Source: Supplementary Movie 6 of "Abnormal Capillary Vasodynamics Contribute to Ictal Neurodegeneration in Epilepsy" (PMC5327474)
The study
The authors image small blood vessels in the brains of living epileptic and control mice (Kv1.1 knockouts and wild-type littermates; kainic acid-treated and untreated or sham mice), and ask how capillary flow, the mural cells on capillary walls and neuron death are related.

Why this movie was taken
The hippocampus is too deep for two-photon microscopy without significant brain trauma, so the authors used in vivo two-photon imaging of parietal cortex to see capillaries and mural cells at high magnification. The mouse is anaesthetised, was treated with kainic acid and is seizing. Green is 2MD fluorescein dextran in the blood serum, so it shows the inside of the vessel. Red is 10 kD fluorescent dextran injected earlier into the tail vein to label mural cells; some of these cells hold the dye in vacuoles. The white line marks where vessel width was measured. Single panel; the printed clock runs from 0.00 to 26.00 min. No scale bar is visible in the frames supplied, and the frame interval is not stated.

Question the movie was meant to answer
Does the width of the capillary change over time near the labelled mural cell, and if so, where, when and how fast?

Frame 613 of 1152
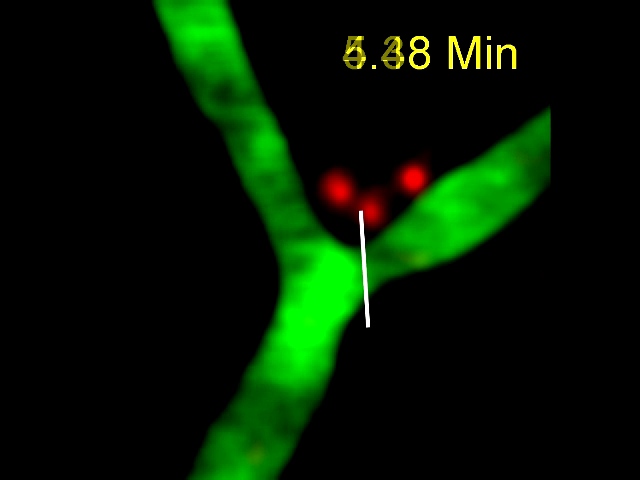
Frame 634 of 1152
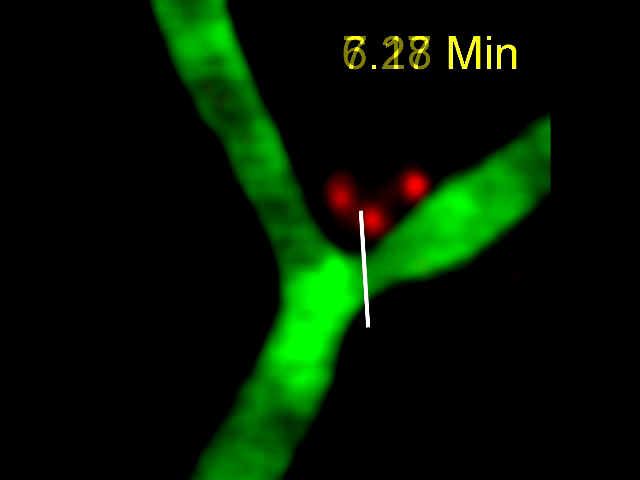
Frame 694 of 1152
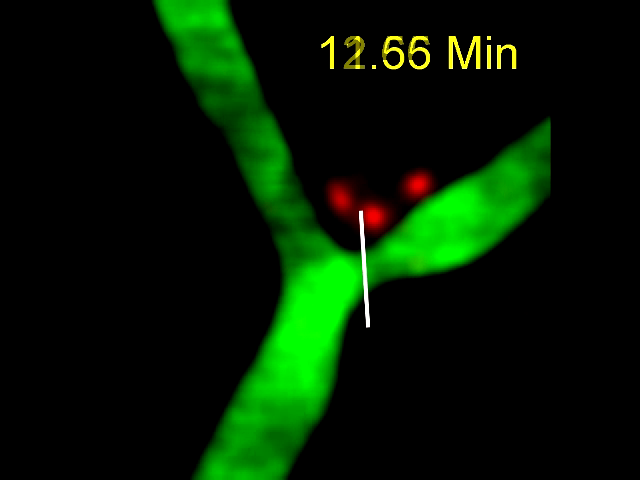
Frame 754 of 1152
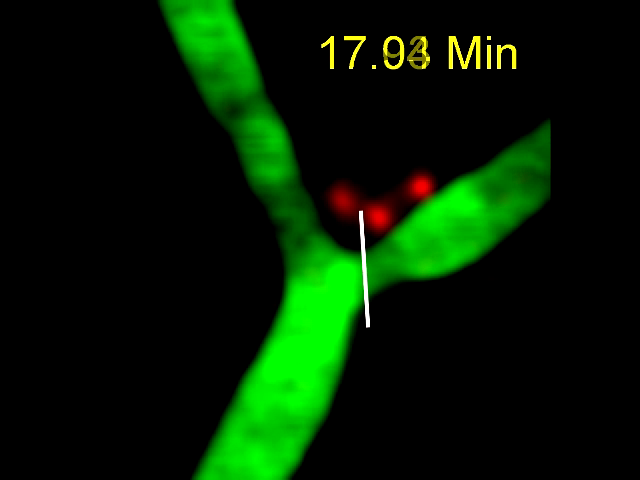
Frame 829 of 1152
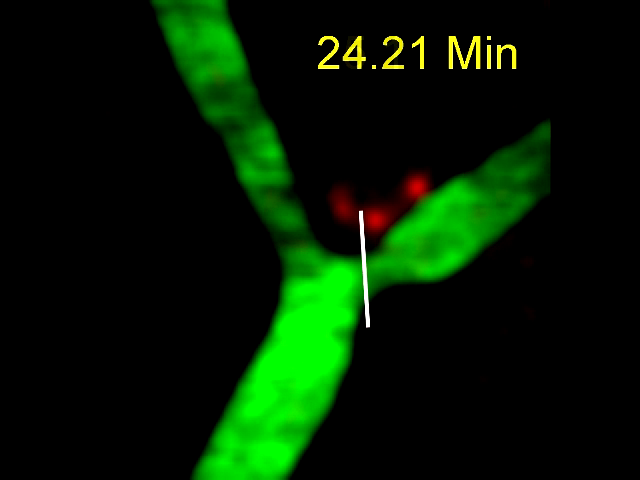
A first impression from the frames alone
The neck closes over minutes but most of the width returns within one scan interval. Seen: matched by anatomy, the neck slims in steps from about 11.7 min, loses about 40% near 15.2 min, is still tight at 16.14 min, is mostly open at 17.04 min and fully open by 17.93 min. The wider stretch beyond keeps its calibre. Known from other work: pericytes contract with calcium and actomyosin tension, and their relaxation is often the slower phase. Inference: slow build-up with abrupt loss looks like tension held against pressure and then failing, or a trapped cell being released, more than graded tone. The replay is not a second event, and the 0.9 min spacing hides the true release speed.

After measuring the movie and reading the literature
Brain capillary neck narrows slowly, reopens quickly
In a seizing mouse, the neck of one tiny brain vessel narrowed by about 40% over roughly two to four minutes and then regained most of its width within about a minute, just as the authors report and plot.

The observation is real, in one event in one vessel of one mouse, and it is the paper's own result. The cause cannot be tested here: the supplied images hold no depth, calcium, pressure or flow data.

The movie is a cross-faded display of 30 images about 0.9 min apart, so I measured one frame near the end of each fade. The shortest chord across the neck, taken from the vessel outline, fell from 39.8 px at 11.66 min to 23.7 at 15.24. It was 26.2 at 16.14 and back to 39.8 at 17.04, against a usual 41.5 with SD 2.6. That is a 43% loss, with opening about three times faster than closing. The branch beyond did not narrow, and dye in the neck fell and returned with the width.

A stricter test weakened one part. Width at half of local brightness, which corrects for a dim neck, shows a loss of about 35%, with the neck already tight by 13.45 min. Reopening still took one interval and was the largest step of 29, but the speed ratio has a 95% range of 0.93 to 18.8, so equal rates are not excluded by this measure. The fixed threshold gives 3.1 to 8.3. Narrowing and quick reopening stand; how lopsided the event was is less certain.

Artefacts are present. The tissue slides about 15 px, mainly before the event, and the trunk brightens as narrowing begins, which suggests some change of focus. But at reopening no other structure, including the red label, takes an unusual step. Focus cannot be ruled out completely.

The best explanation is local mural-cell constriction opposed by blood pressure, about 60% likely. A blood cell wedged in the neck is a live rival, because the neck does go dark late on, though it was already narrow while bright. "Tension failing" cannot be distinguished from ordinary relaxation at this sampling.

One of four other movies opened shows the asymmetry: a hippocampal capillary fills in about 1.2 s and takes about 6 s to lose half its dye. Two could not be timed and one was only viewed.

The paper states "a slow onset and fast termination dynamics", plots it in Figure 4AA and gives the pressure explanation with Supplementary Figure 2. The first reader's observation adds nothing to that. One untested lead remains: in the published means onset is slower than release in three of three epileptic groups and about equal in three of three control groups, mostly without significant differences between groups.

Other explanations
1. A trapped red cell, white cell or platelet excludes dye from the neck and is then dislodged: about 18%. For: the neck is dark at 15.24 and 16.14 min (peak 84 and 103, usually 125-200), and correcting for dimness shrinks the pinch from 43% to about 35%. The paper shows blood cells clogging at constrictions. Against: a pinch remains after that correction, and it was present at 13.45-14.35 min while the neck was bright (peak 138-179).

2. Change of focus or tilt across a neck leaving the plane: about 17%. For: the trunk brightens and widens just as narrowing starts. Against: it stays bright while the neck reopens; red label and other vessels take no unusual step at reopening; the branch beyond does not narrow. No depth information, so not excluded.

3. Fixed measuring line on moving tissue: under 5% as the whole cause, since positions tied to the anatomy show the event. It may inflate depth: 51.5 to 21 px (59%) along the line from the first image, against 43% (anatomical chord) or 35% (half-maximum).

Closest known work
Nearest: PMC5327474 (source, opened): the same event, same movie, same slow-onset fast-release conclusion, same pressure explanation. What is left as new: nothing in the observation; only the note that the depth and speed ratio depend on how width is measured.

PMC7201096 (opened by keyword): light-driven pericyte contraction narrows cortical capillaries, with a rapid phase in seconds and a slower phase over tens of seconds. Driven, not spontaneous; no release rate in the passages read.

PMC7566700 (opened by keyword, abstract seen in search): seizures cause sustained constriction of penetrating arterioles in awake mice. Different vessel and timescale.

PMC9057602 and PMC11537984 (abstracts only): pericyte calcium and capillary constriction in ischaemia and Alzheimer models.

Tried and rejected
The first frame-difference script ran out of memory, redone in a check. The automatic crotch registration in a check failed (constant row 479, zero neck widths); only its fixed-line column and the baseline of the a check chord are used. Redone with a working crotch finder in checks. Thresholds of 60 and 80 gave the same event but broke down where the neck or branch was dim (zeros). Upper-left vessel half-maximum widths were too noisy to serve as a control; its mean brightness was used instead. The half-maximum test weakened the asymmetry and is reported as evidence against. Movies 2 and 3 could not be used for rates.

